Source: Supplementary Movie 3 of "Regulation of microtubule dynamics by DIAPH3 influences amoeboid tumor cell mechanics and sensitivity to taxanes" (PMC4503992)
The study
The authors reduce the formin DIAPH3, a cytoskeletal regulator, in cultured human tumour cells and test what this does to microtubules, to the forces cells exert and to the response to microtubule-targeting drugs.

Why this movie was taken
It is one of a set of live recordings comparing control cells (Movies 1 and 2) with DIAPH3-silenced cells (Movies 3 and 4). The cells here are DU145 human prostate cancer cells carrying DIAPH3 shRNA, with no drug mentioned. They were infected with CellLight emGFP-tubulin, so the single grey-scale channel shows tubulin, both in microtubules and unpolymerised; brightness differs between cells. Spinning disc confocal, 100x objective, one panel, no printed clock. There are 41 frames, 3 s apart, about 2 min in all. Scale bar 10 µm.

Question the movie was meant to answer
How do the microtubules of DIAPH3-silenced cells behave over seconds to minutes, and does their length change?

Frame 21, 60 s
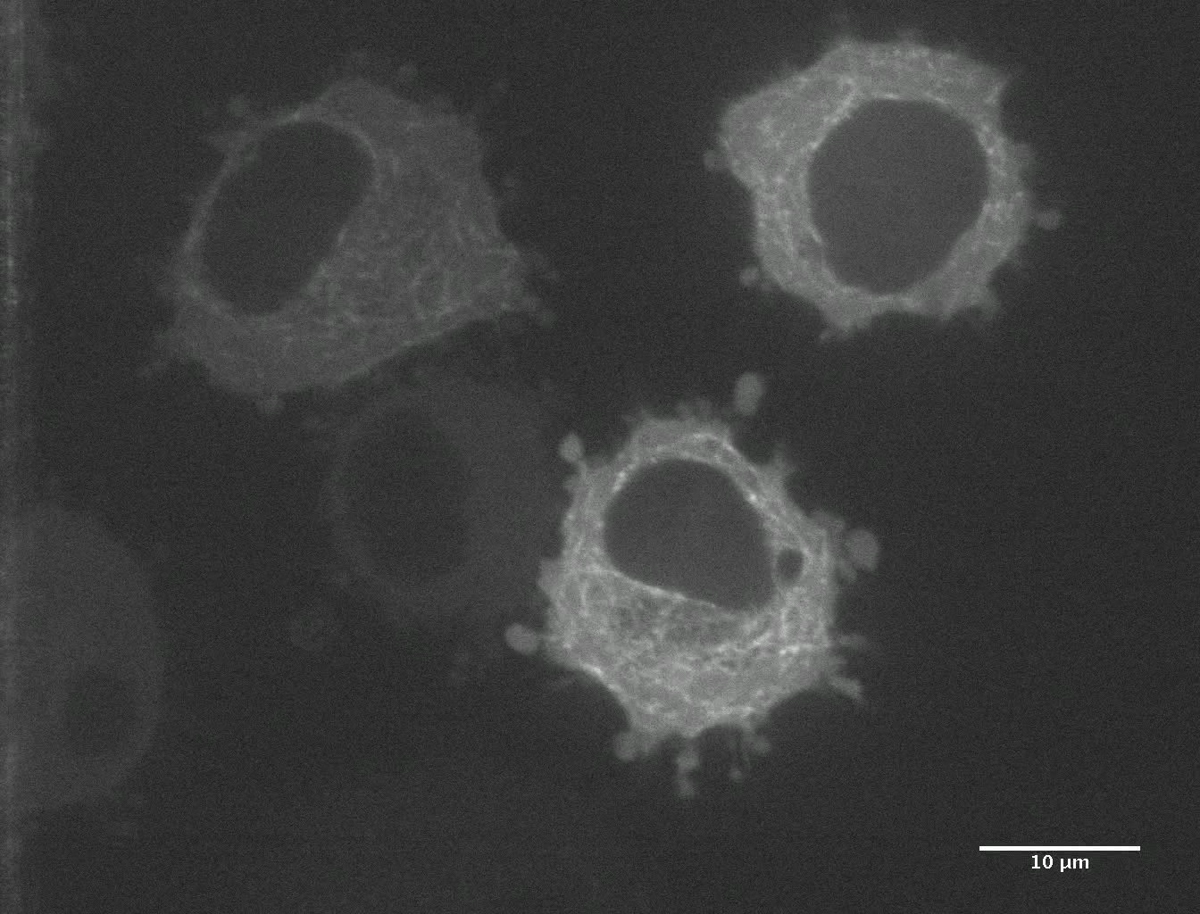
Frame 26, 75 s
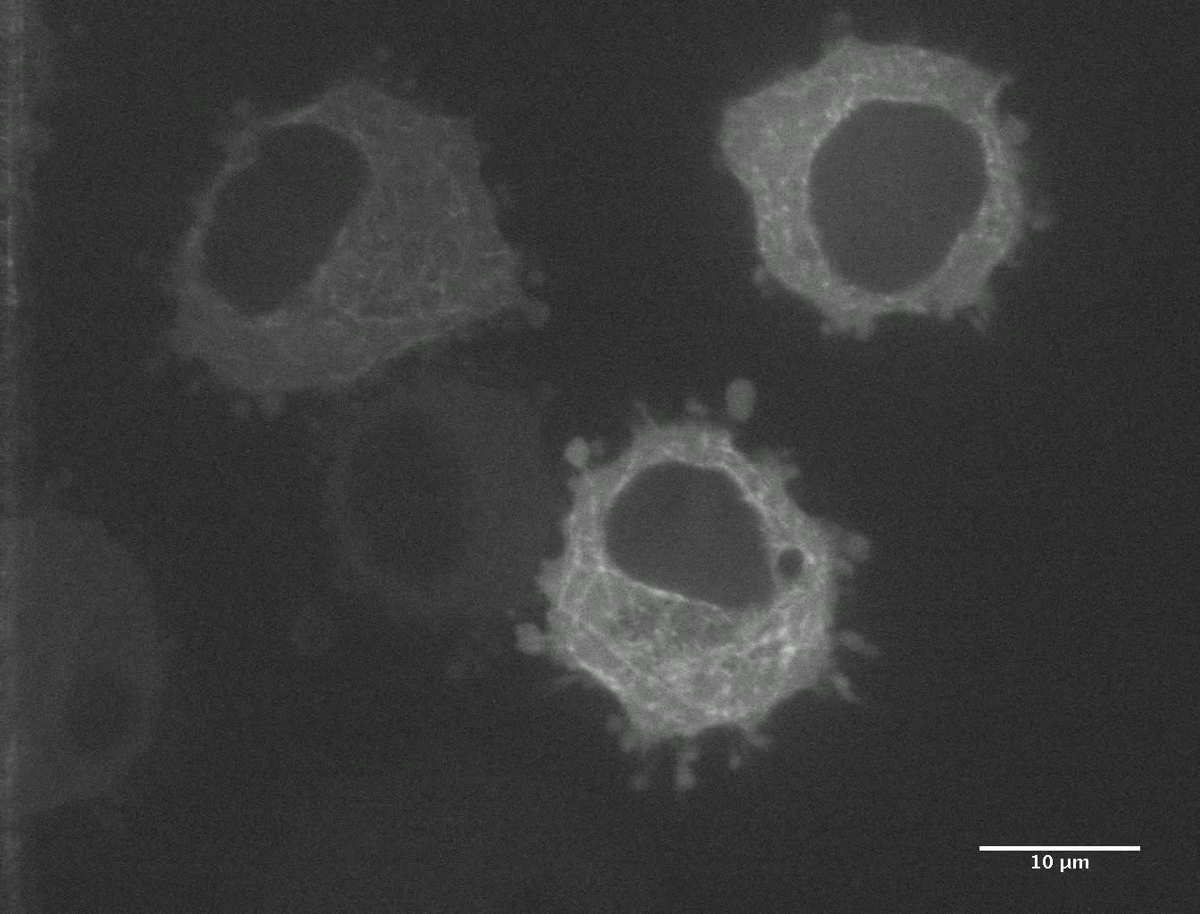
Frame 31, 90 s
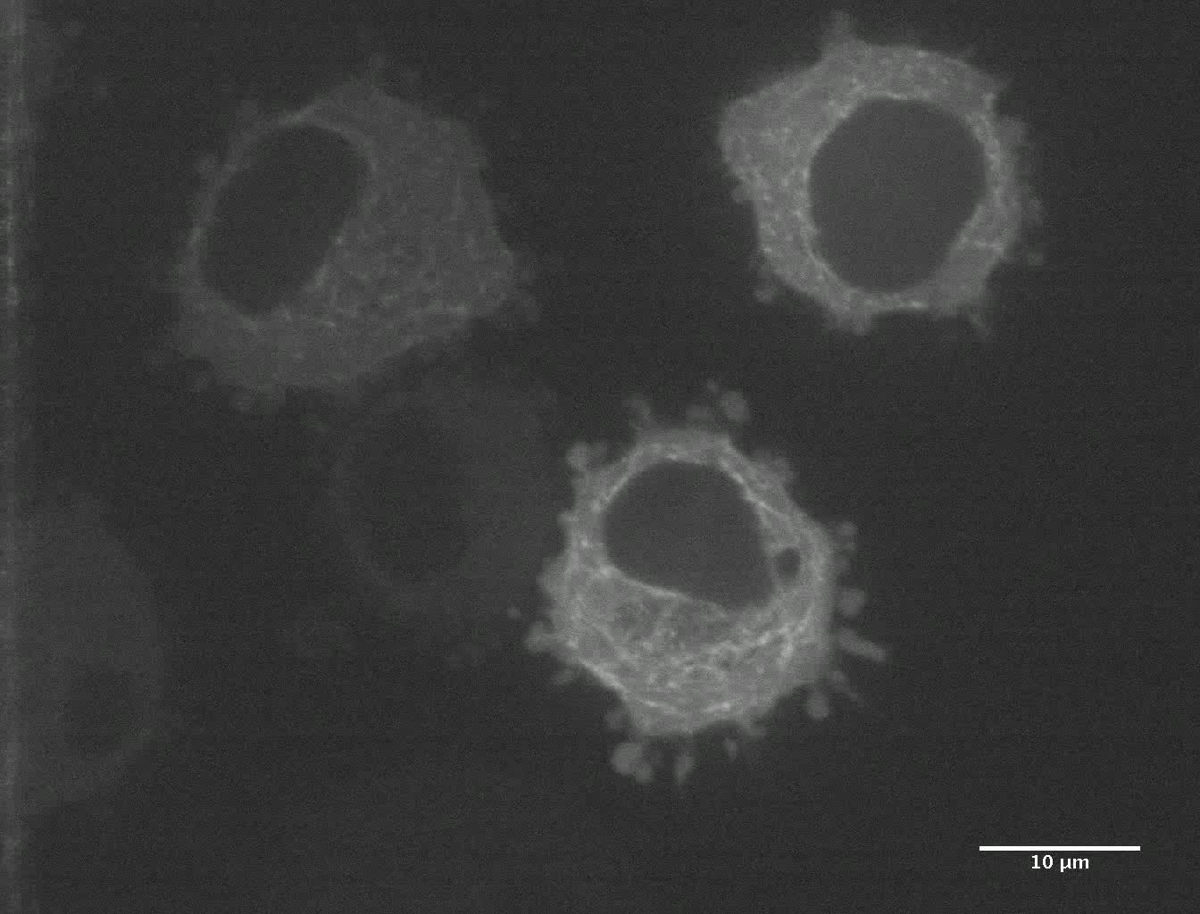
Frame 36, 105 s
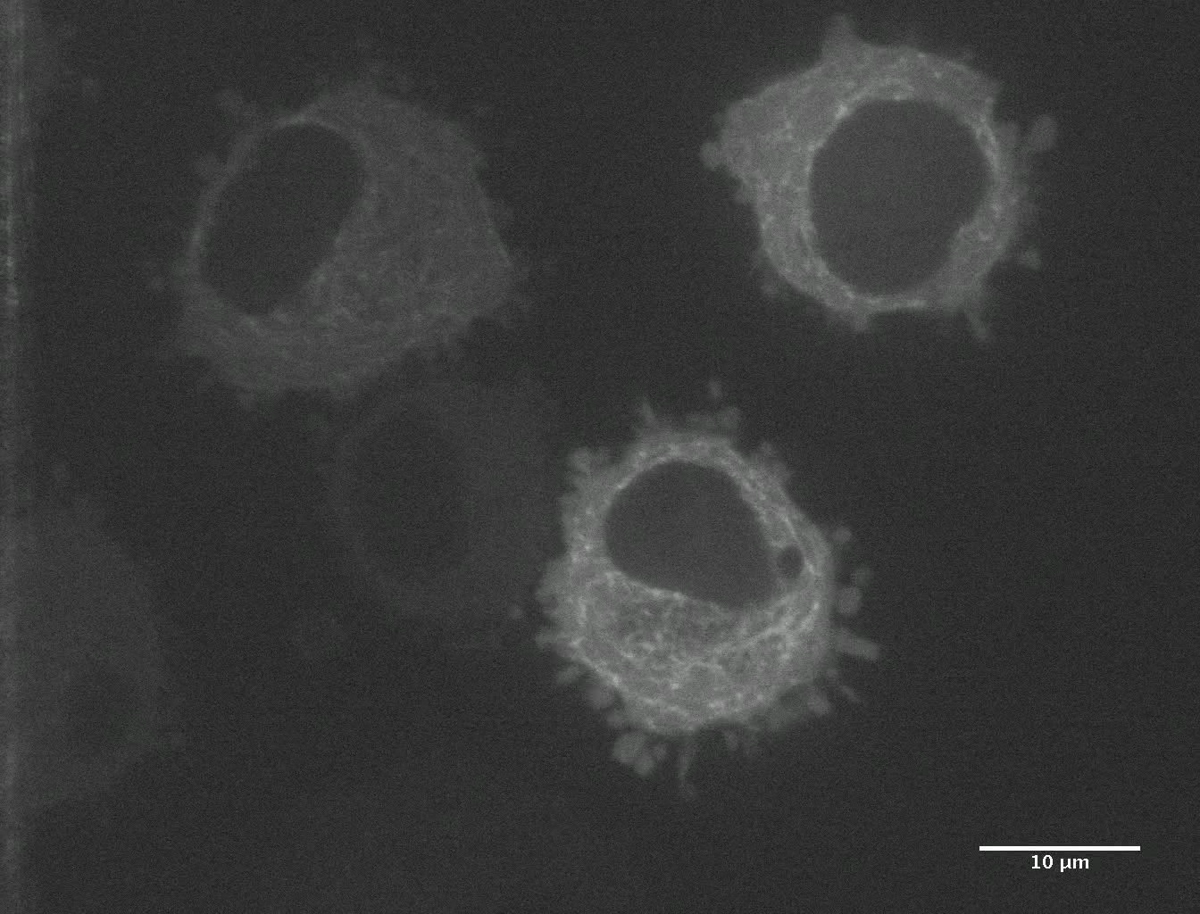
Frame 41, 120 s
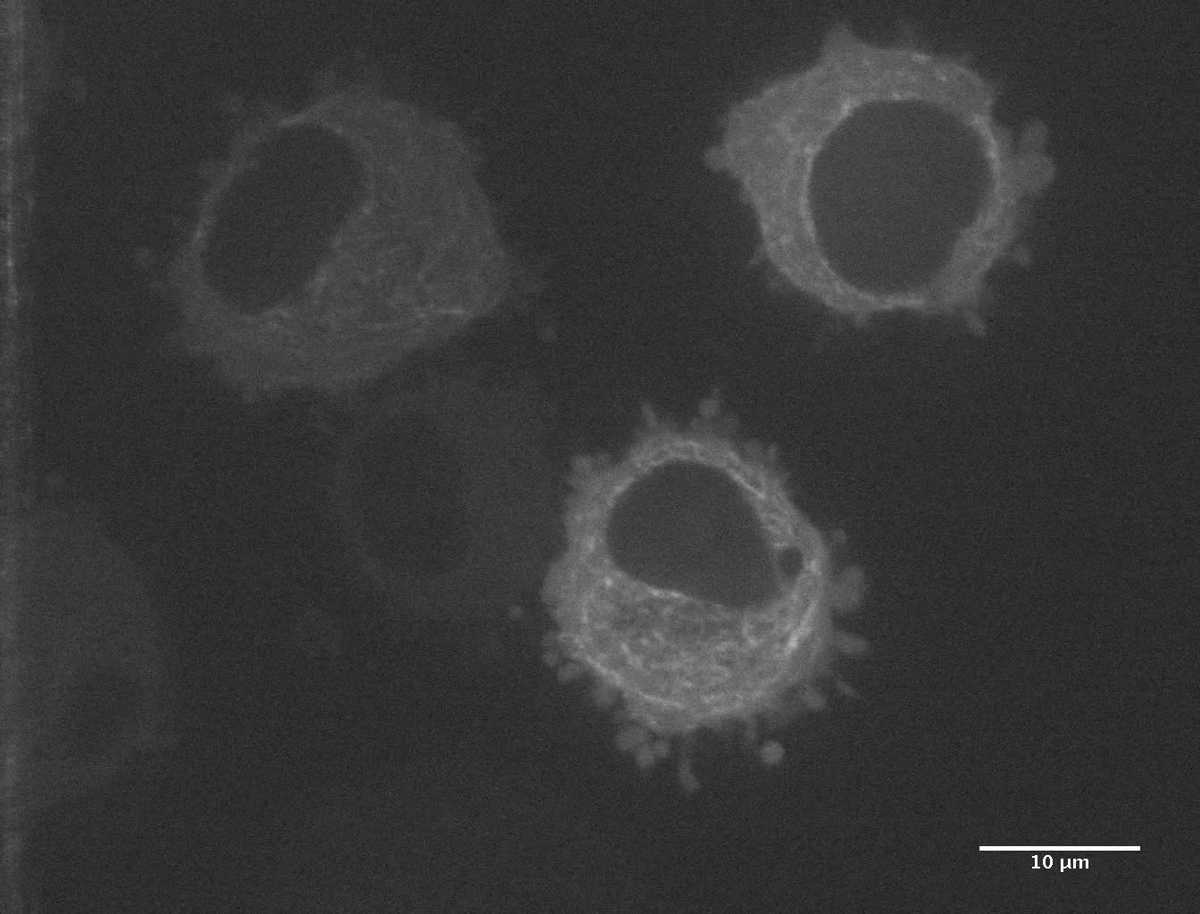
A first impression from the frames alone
Microtubules change from a crossing network to arcs parallel to the margin as the cell rounds. At 0 s the brightest cell's filaments cross at many angles and its outline is spiky. From about 90 s the clearest bundles are curved and follow the margin, ending with a side-margin bundle at 108-120 s. A filament parallel to the margin also appears in the dimmer cell at about 75-84 s. Microtubules that are too long for a shrinking outline are expected to bend along the cortex. The inference is that array geometry here follows cell retraction and that polymer need not change length. Retraction could therefore confound a reading of length. A shift to a higher optical section in a rounding cell could look similar.

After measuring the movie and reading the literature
Edge-parallel microtubules appear in two of five cells
In two of five measured DIAPH3-silenced prostate cancer cells, the outer microtubules came to run along the cell edge within two minutes, but three neighbours that also shrank did not show this, so shrinkage alone does not account for it.

One plane and one label cannot separate bending from growth, sliding or a change of focus, so no cause is established here.

What is seen: in 2 of 5 measured DIAPH3-silenced cells, outer microtubules become more parallel to the cell edge over two minutes; in 3 of 5 they do not. The brightest cell, the one the first reader chose, is the clearest: 0.14 to 0.31 on a scale where 1 is fully parallel. It survives a fixed mask and a dimming-and-noise null and every zone and threshold tried. The change begins by 45 s, earlier than stated, and does not reach deeper cytoplasm. In the dimmer cell the reported filament is real but brief, and the cell as a whole does not follow.

The reader proposed that microtubules too long for a shrinking outline bend along it. As the main cause this is not supported. Two cells that shrink about 7-12% at every outline threshold show no rise. Squeezing frame 1 into the final outline supplies about a quarter of the bright cell's rise and a third of the other riser's. Against my reading, the squeeze fits the dim cell well (0.064 predicted, 0.069 observed), and a faint parallel line does drift inward about 0.6 µm with the bright cell's margin before brightening. Carriage therefore contributes.

Filament patterns change quickly: correlation is 0.36 after 30 s against a static ceiling of 0.99, or 0.47 after allowing local motion. Late arcs generally cannot be traced to early filaments. Local turnover or regrouping is my inference at about 45%; a changed peripheral section is close behind at 35%, because the margin softens and the vacuole shrinks, although nuclear area and edge are steady.

The feared confound for length is limited in plane: over the paper's 30 s window the bright cell loses about 4% of area, roughly 2% in linear size, against a median length change of about 40-45% read by eye from Fig. 3b. Tilting out of plane is not addressed.

Controls show no rise in 0 of 2 movies, but they are elongated, cropped and partly explained by bleaching, so no link to DIAPH3 is claimed.

Fig. 2g is a still of these cells and marks a short filament near the lower edge; no figure or passage read reports orientation. Edge-parallel outer microtubules in round cells are known (PMC11697242). What remains is a modest live instance. Z-stacks with EB3 would decide.

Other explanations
(1) Changed optical section at the periphery as the cell rounds, about 35%. FOR: one plane; margin edge softens 0.191 to 0.161 and nucleus/cytoplasm ratio falls 0.174 to 0.125; vacuole area falls from about 450 to 350 px. AGAINST: nuclear area unchanged (15851 to 15942), nuclear edge no blurrier (0.288 to 0.329). Not excluded.
(2) The reader's account, bending by the shrinking outline as main cause, about 15%. FOR: both rising cells shrink; the warp moves their scores the right way; a line drifts in with the margin. AGAINST: 3 of 5 cells do not rise. Two of those, right and s5 right, shrink about 7-10% and 11-12% at all three thresholds; the third, dim, is threshold-dependent. The warp predicts 0.202 and 0.177 for right and s5 right, observed 0.126 and 0.120. For dim it predicts 0.064, observed 0.069, so the passive account fits that cell.
(3) Artefact of bleaching, noise or mask, about 5% for the bright cell: nulls and fixed mask. Falls elsewhere are partly bleaching: null/late right 0.157/0.126, dim 0.084/0.069, s5 right 0.147/0.120; I read these as no rise, not as active loss.
(4) Unrelated cell-to-cell fluctuation: 2 up, 3 not up cannot be told from chance. This removes any general rule, not the event itself.

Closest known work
Nearest: PMC11697242 (opened; Blob et al. 2024): in fixed mouse fibroblasts on circular patterns, microtubules are radial inside and parallel to the cell edge at the outer rim, with or without actin and vimentin. Same: edge-parallel outer microtubules in round cells. Differs: fixed, averaged, no shrinkage, no DIAPH3. LEFT AS NEW: only that the arrangement increases within two minutes in 2 of 5 live silenced cells. PMC5093320 (opened): in Drosophila epidermis alignment follows cell shape; comets meeting the border below 30 degrees mostly zip along it, above 60 degrees mostly undergo catastrophe. Same: boundary-guided alignment. Differs: elongating epithelium. Abstract only: PMC4790857, bends from transport and pinning; PMC5860797, platelet marginal band coiling on activation; PMC7265309, microtubule loss triggering retraction in dendritic cells.

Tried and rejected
First direction map too strict to read. One script printed nothing, rerun as 18. Control-cell area is unreliable (s3 rises 9% with neighbours in frame), so I drop any claim that controls do not shrink; s2 alone holds its in-frame area. Vacuole measure has one outlier (875 px). Bleaching, moving mask and passive warp fell short for the rise. My first draft said all five cells lose 7-14%: this holds at the middle threshold only, with dim at 1.037 and bright at 0.954 at other thresholds.

